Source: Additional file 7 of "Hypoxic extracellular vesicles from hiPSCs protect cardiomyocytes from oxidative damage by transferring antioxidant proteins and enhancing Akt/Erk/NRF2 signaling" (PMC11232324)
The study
The authors differentiate human induced pluripotent stem cells (hiPSCs) into cardiomyocytes, subject them to oxygen-glucose deprivation and reoxygenation, and test how extracellular vesicles from hiPSCs grown at 21, 5 or 3% oxygen affect them.

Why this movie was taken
It is part of the basic characterisation of the cardiomyocytes before the injury experiments. The cells come from hiPSC line L3 (foreskin fibroblasts reprogrammed with Sendai vectors), differentiated on Geltrex by modulating Wnt/β-catenin signalling (GSK3β inhibitor, then IWR-1). No injury or vesicle treatment is mentioned for this movie. Single greyscale panel, apparently transmitted light, with no fluorescent marker described. The day of differentiation, whether it was filmed before or after replating and lactate selection, and the microscope are not stated. The dark round bodies are not named in the paper. The printed clock runs from 0 to 15.144 s (about 0.1 s per distinct frame; some frames are repeats). Scale bar 250 µm.

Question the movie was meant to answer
Do the differentiated cells show any spontaneous mechanical activity in culture, and if so, where in the field and with what timing?

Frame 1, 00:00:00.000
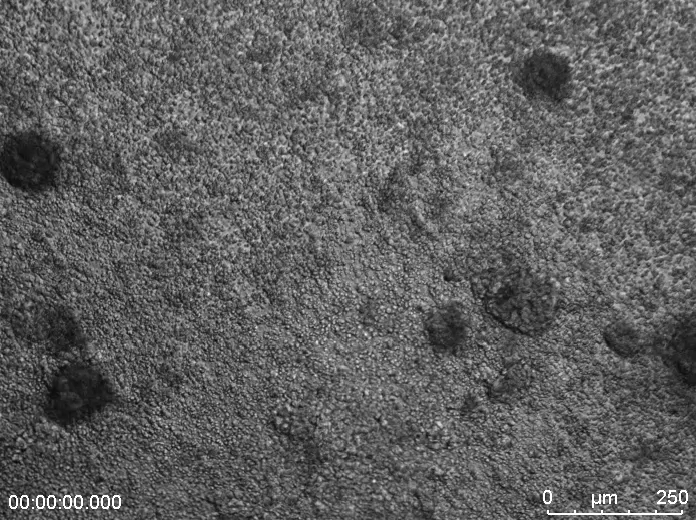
The culture is a crowded, continuous sheet of cells derived from hiPSCs, pushed first toward mesoderm by Wnt/β-catenin activation and then toward a cardiac fate by IWR-1. Cells pack edge to edge with almost no bare substrate, and the uneven texture and focus suggest a thick, probably multilayered sheet. Scattered rounded bodies, many around 100 µm across, block more transmitted light than their surroundings. They are probably compact multicellular clumps on or in the sheet, but could include dying or detached material; nothing here shows which of them, if any, are cardiac.

In other hiPSC-cardiomyocyte cultures, immature myocytes fire without a nerve or pacemaker node. Membrane currents, including the HCN-carried funny current, and calcium cycling by the sarcoplasmic reticulum bring the membrane to threshold; calcium then enters through L-type channels, triggers further release through ryanodine receptors, and binds troponin so that sarcomeres shorten. Gap junctions pass the impulse between neighbours, and adhesion transmits the pull even to non-contractile cells.

The movie asks whether this machinery works here without stimulation, where, and how regularly. One frame cannot separate rest from contraction, and sarcomeres are not resolved, so this is only the positional reference for the displacements to come.

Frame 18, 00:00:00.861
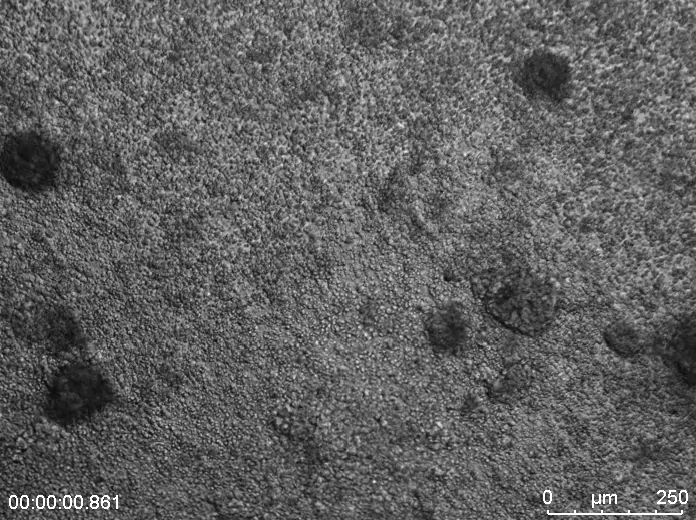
The myocytes are in a rest between beats for the first 0.8 s: cells and rounded bodies keep their positions to within about 0.1 µm. Only at 0.86 s does the lower central tissue begin to slide, together and by less than 1 µm, toward the lower border. In other hiPSC-cardiomyocyte cultures a contraction and relaxation usually takes a few hundred milliseconds, so a sizeable beat earlier in this interval should have shown up, although isolated twitches of single cells could be missed.

The pause is probably diastole, with cytosolic calcium low, the sarcoplasmic reticulum refilled by SERCA, and the membrane drifting slowly toward threshold. None of that is visible without a voltage or calcium reporter. Because the shift at the end is coordinated across many cells and graded in space, stage drift is unlikely; it may be the first pull of a contraction, but at this size it is only a beginning. The lack of drift before it makes this a sound resting baseline.

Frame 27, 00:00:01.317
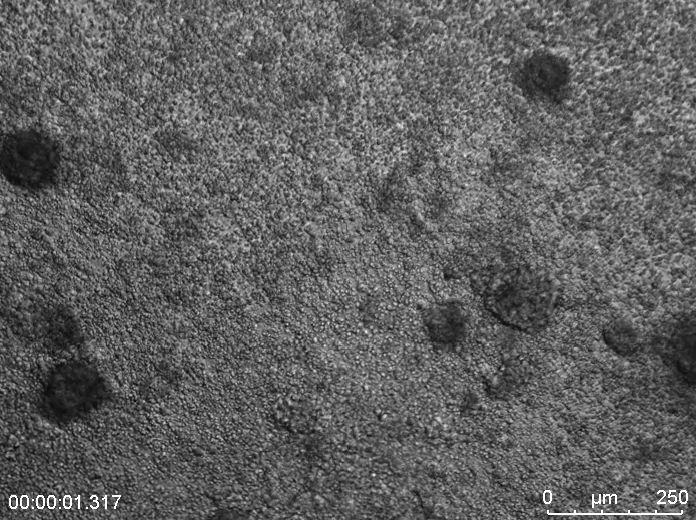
The myocytes contract, with no stimulus mentioned, and the tissue moves in two opposite phases. The lower central sheet is first pulled about 11 µm toward the lower border, peaking near 1.0 s, then reverses and by 1.3 s lies about 12 µm beyond its resting place, toward the middle. The lower-left clump is drawn about 10 µm outward, the central bodies about 7 µm, and the upper-right one under 3 µm. Such uneven movement rules out stage drift.

The motion sweeps through the sheet. It begins at the lower border and reaches the upper field about 0.19 s later, 0.74 mm away. Tissue ahead is briefly stretched and then shortens, losing about 4% of its area in patches of the lower centre, beside the central bodies and toward the upper left, while both lower corners are stretched. A contraction wave entering from the lower border would explain both phases: cells are pulled toward the shortening front, then back by neighbours that shorten after them.

Probably calcium entry and release engage sarcomeres in successive groups of myocytes, though neither calcium nor voltage is visible. The starting cells could lie outside the field, and tissue that moves need not be shortening itself.

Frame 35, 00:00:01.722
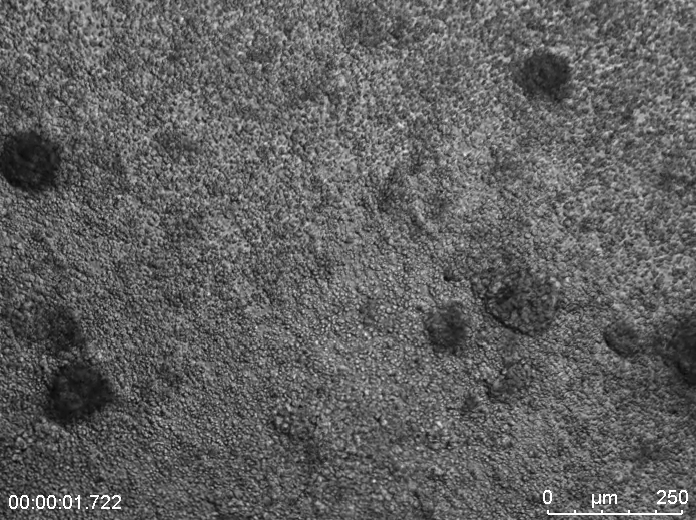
The myocytes now relax, lower field first. The lower sheet starts back from its 1.3 s position at once, so a dark body that had risen past the lower border slips out of the field. The central tissue reaches its furthest point slightly later, near 1.37 s, and a patch near the upper centre is still shortening until about 1.47 s. The lower-left clump swings back about 10 µm and the central ones 6-7 µm, while the upper-right one moves back about 2 µm. Most of the return is over by 1.5-1.6 s, and by 1.7 s the sheet lies within about 0.3 µm of where it started. Recoil to the same place makes the earlier displacement very probably a spontaneous contraction, lasting about 0.7 s in all.

The order suggests that the tissue activated first also lets go first. Underneath, the membrane is probably repolarising through potassium currents while SERCA and the sodium-calcium exchanger remove cytosolic calcium, so troponin releases calcium and cross-bridges detach. Stretched titin, matrix and neighbouring cells can return the sheet passively, which would suit the slowing tail. Calcium itself is not visible, and one cycle cannot show rhythm; a similar second movement would.

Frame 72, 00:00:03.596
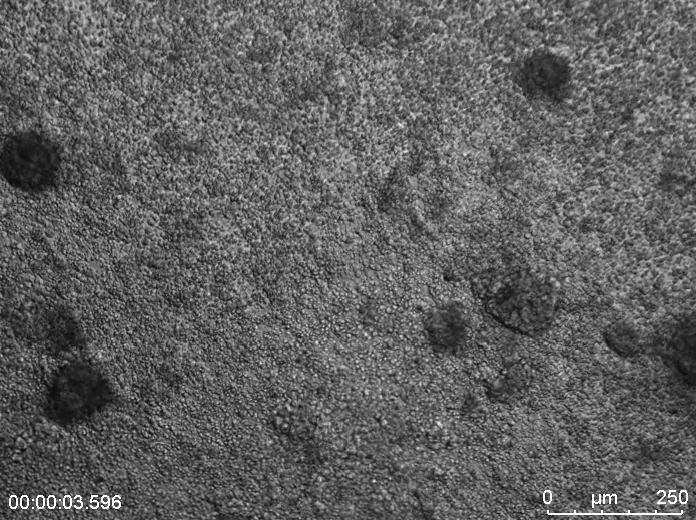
The myocytes have beaten a second time and are resting again at 3.6 s. After about 1 s of stillness, the lower central tissue moves toward the lower border from about 2.75 s, peaks there near 2.85 s, is displaced about 12 µm the other way by 3.15 s, and is back by about 3.45 s. The motion again starts at the lower border and reaches the upper field about 0.19 s later, with almost the same size at each place as before. The repeat shows that the first movement was not a single twitch or a mechanical disturbance of the dish.

The two beats start about 1.8 s apart, or 33 per minute. The tissue now lies within about 0.3 µm of its first resting layout, so relaxation is essentially complete between beats. During the pause cytosolic calcium is probably low while inward currents and spontaneous calcium release bring some cells back toward threshold; in other work, hiPSC-derived pacemaker cardiomyocytes carry an HCN-type funny current and beat by themselves [PMC8245366]. Here neither calcium nor voltage is seen, and one interval cannot show whether the rhythm is steady.

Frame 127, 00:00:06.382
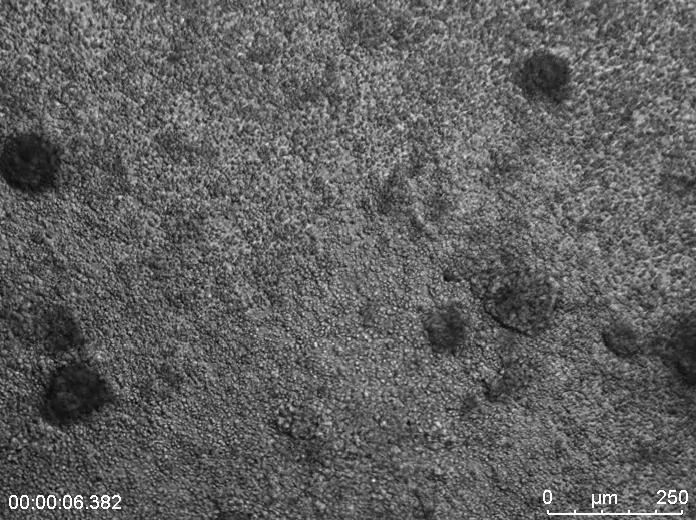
The myocytes complete a third beat and are partway through a fourth, so the beating is recurrent. The third starts near 4.45 s, carries the lower central tissue toward the lower border by 4.56 s and past rest the other way by 4.86 s, and is over by about 5.1 s. The sheet is then still until about 6.1 s.

At 6.38 s the tissue is caught while the contraction crosses it. The lower centre, which went toward the lower border first, is passing back through its resting position; the middle is still 3-4 µm toward the lower border; and the upper-right body is at its own maximum of about 2.6 µm. The lower-left clump is already about 6 µm outward. These different phases at one moment fit shortening that moves through the sheet rather than a single simultaneous pull, although elastic coupling carries some of the motion.

The starts near 0.9, 2.75, 4.45 and 6.15 s give intervals of about 1.7-1.8 s, or 34-35 per minute, with no beat skipped. Recovery between beats fits restored membrane excitability and calcium stores, though neither is visible. The same starting edge each time suggests one leading group of myocytes, in or beyond the lower part of the field.

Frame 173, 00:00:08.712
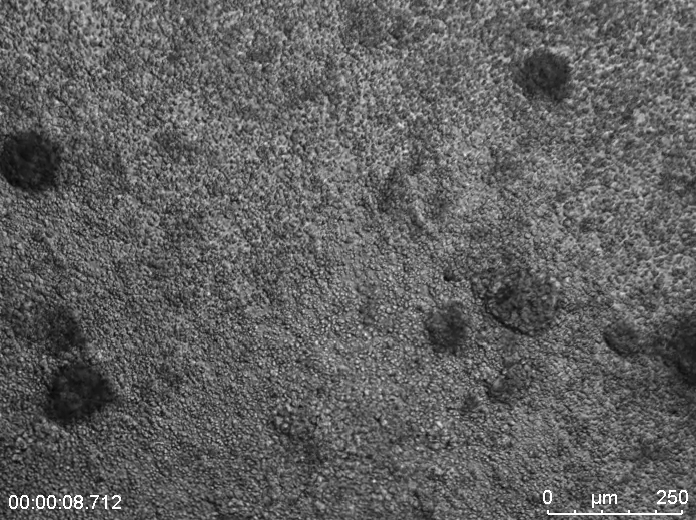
The myocytes finish the fourth beat, rest, and complete a fifth. The lower central tissue reaches its furthest point toward the middle near 6.55 s and the sheet is still by about 6.85 s. The next beat starts at the lower border near 7.85 s, moves the lower centre first toward that border (7.95 s) and then the other way (8.26 s), and is over by about 8.5 s. At 8.7 s the lower-left clump and the upper-right body are back at rest.

The five starts so far lie 1.67-1.82 s apart, about 35 per minute, and each beat displaces the tissue by almost the same amount. Such repetition suggests one dominant pacemaking group, probably driven by membrane currents and calcium cycling, and full return argues against sustained contracture.

The spread is also reproducible: on each beat the upper field moves 0.18-0.19 s after the lower one, a speed of about 4-5 mm/s. Pluripotent-stem-cell cardiomyocyte sheets conducted at about 35 mm/s on day 18 and up to 120 mm/s on day 28 [PMC5339708], and at 14 mm/s in one slow chip [PMC13628578]. The mechanical front here is slower, which may reflect weak or tortuous coupling, or the lag between excitation and visible shortening; motion alone cannot give electrical conduction velocity.

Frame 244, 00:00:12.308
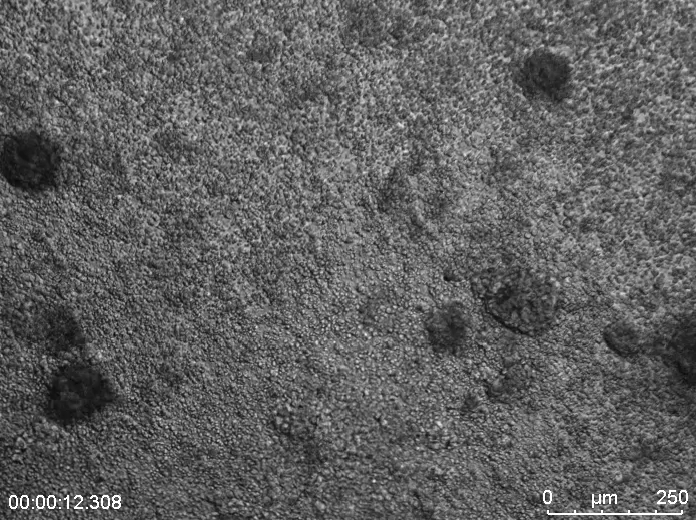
The myocytes beat twice more, and at 12.3 s the sheet has the same resting layout as at 8.7 s. The sixth beat starts near 9.6 s and is over by about 10.3 s; the seventh starts near 11.45 s and ends by about 12.15 s, with about 1.1 s of stillness between them. In each, the lower central tissue moves about 11 µm toward the lower border, then about 12 µm past rest the other way, then returns, while the upper-right body moves under 3 µm.

The intervals are about 1.8 s, or 33-34 per minute, so the rhythm continues beat by beat. Shortening and recoil fit within about 0.7 s, leaving most of the cycle for rest.

The same edge leads, the upper field follows after the same delay, and the same patches shorten, which suggests stable coupling to one pacemaking group. Probably SERCA and sodium-calcium exchange clear calcium well before the next depolarisation, letting cross-bridges detach; progressive calcium overload would more likely leave the tissue partly shortened, and no residual displacement builds up. Neither calcium nor the initiating cells are visible.

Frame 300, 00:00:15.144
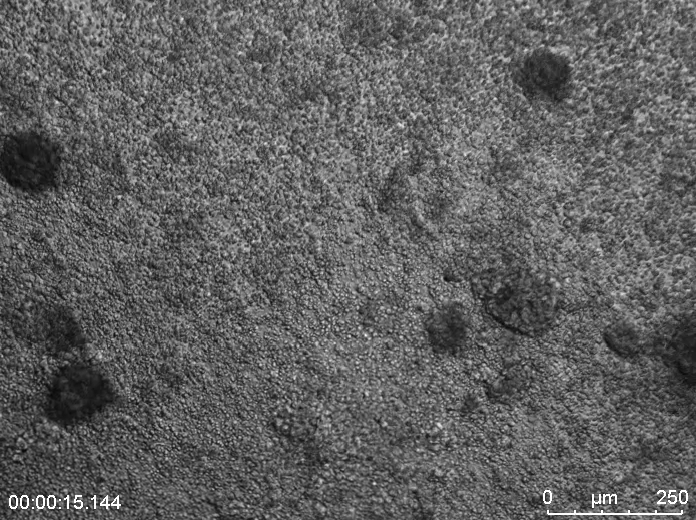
The myocytes complete an eighth beat, rest, and begin a ninth as the movie ends. The eighth starts near 13.3 s: the lower central tissue is toward the lower border at 13.4 s and furthest the other way at 13.7 s, when the lower-left clump is also drawn outward; the central tissue follows at 13.8 s, and the sheet is at rest by about 14.0 s. It is then still until about 15.05 s. In the last two frames the lower central cells slide toward the lower border again, by up to 3.7 µm at 15.14 s, while the upper field has not yet moved. This matches the very start of the first beat, so the tissue is last seen in early contraction.

The nine starts are 1.67-1.87 s apart, mean 1.78 s, about 34 per minute, with none skipped. The intervals shorten slightly over the first beats and then lengthen again, a small variation that a single short recording cannot explain.

Spontaneous activity is therefore clear and strongest in the lower field. Probably one coupled myocyte network drives it through membrane currents and calcium cycling, but motion alone cannot reveal its pacemaker, its purity, or how much tissue is pulled passively.

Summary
The sheet contains hiPSC-derived cells, very probably cardiomyocytes, that contract without any stimulus mentioned, then relax fully and rest. Probably their membrane currents and calcium cycling bring a coupled network to threshold, sarcomeres shorten, and cell adhesion drags neighbours along. Neither voltage nor calcium is visible.

Eight complete beats start near 0.9, 2.75, 4.45, 6.15, 7.85, 9.6, 11.45 and 13.3 s, and a ninth begins in the last two frames, near 15.1 s. Each lasts about 0.7 s and leaves roughly 1 s of stillness. At every beat the lower central tissue moves about 11 µm toward the lower border, then about 12 µm past rest the other way, then returns. The motion starts at the lower border and reaches the upper field, 0.74 mm away, about 0.19 s later. Patches in the lower centre, beside the central bodies and toward the upper left shorten by about 4% in area, while the lower corners are stretched. The sheet returns to within about 0.3 µm of its resting layout, so no contracture accumulates.

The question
Yes. The movie clearly shows spontaneous mechanical activity and its timing, and partly shows where it arises. Intervals of 1.67-1.87 s give about 34 beats per minute, with none skipped. Comparing 0 s with 1.317 s shows the displacement, and 3.596, 8.712 and 12.308 s show recovery; at 15.144 s the next contraction has already begun.

Movement is largest in the lower centre and at the lower-left clump (about 10-12 µm), intermediate in the central tissue (7-8 µm), and small at the upper-right body (under 3 µm). The lower edge leads every beat, so the pacemaker probably lies at or beyond it, but motion does not locate it or fully separate contracting cells from cells pulled passively. Cardiac identity is supported by the rhythm but not proven, and purity is not addressed.

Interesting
1. The two opposite phases, together with the delay from lower to upper field, look like a contraction wave: tissue is pulled toward the approaching front, then pulled back by cells that shorten after it. Elastic overshoot alone seems less likely, because shortening itself appears later in the upper left than in the lower centre. The mechanical front moves at about 4-5 mm/s, slower than electrical conduction in related sheets (about 35-120 mm/s [PMC5339708]; 14 mm/s in a slow chip [PMC13628578]). Weak coupling or uneven excitation-contraction delay could explain this. Fast voltage or calcium imaging, with low-dose blebbistatin to remove motion, would help decide.

2. The upper-right tissue moves little and shows almost no local shortening. It may contain few myocytes, be electrically uncoupled, or be held more firmly by the substrate. The contrast is reliable, the explanation open. Troponin T and connexin 43 staining, calcium imaging and traction-force measurement could distinguish them.

3. The rounded bodies ride with the sheet and do not visibly drive it. The sheet beside the small central body shrinks by about 3% in area while the body changes by under 1%, and the lower-left clump is stretched by about 3% as it is drawn outward. They are attached, and probably passive, but weak contraction within them cannot be excluded. Viability dyes, cardiac staining and calcium imaging of the clumps, or filming them after isolation, would test this.

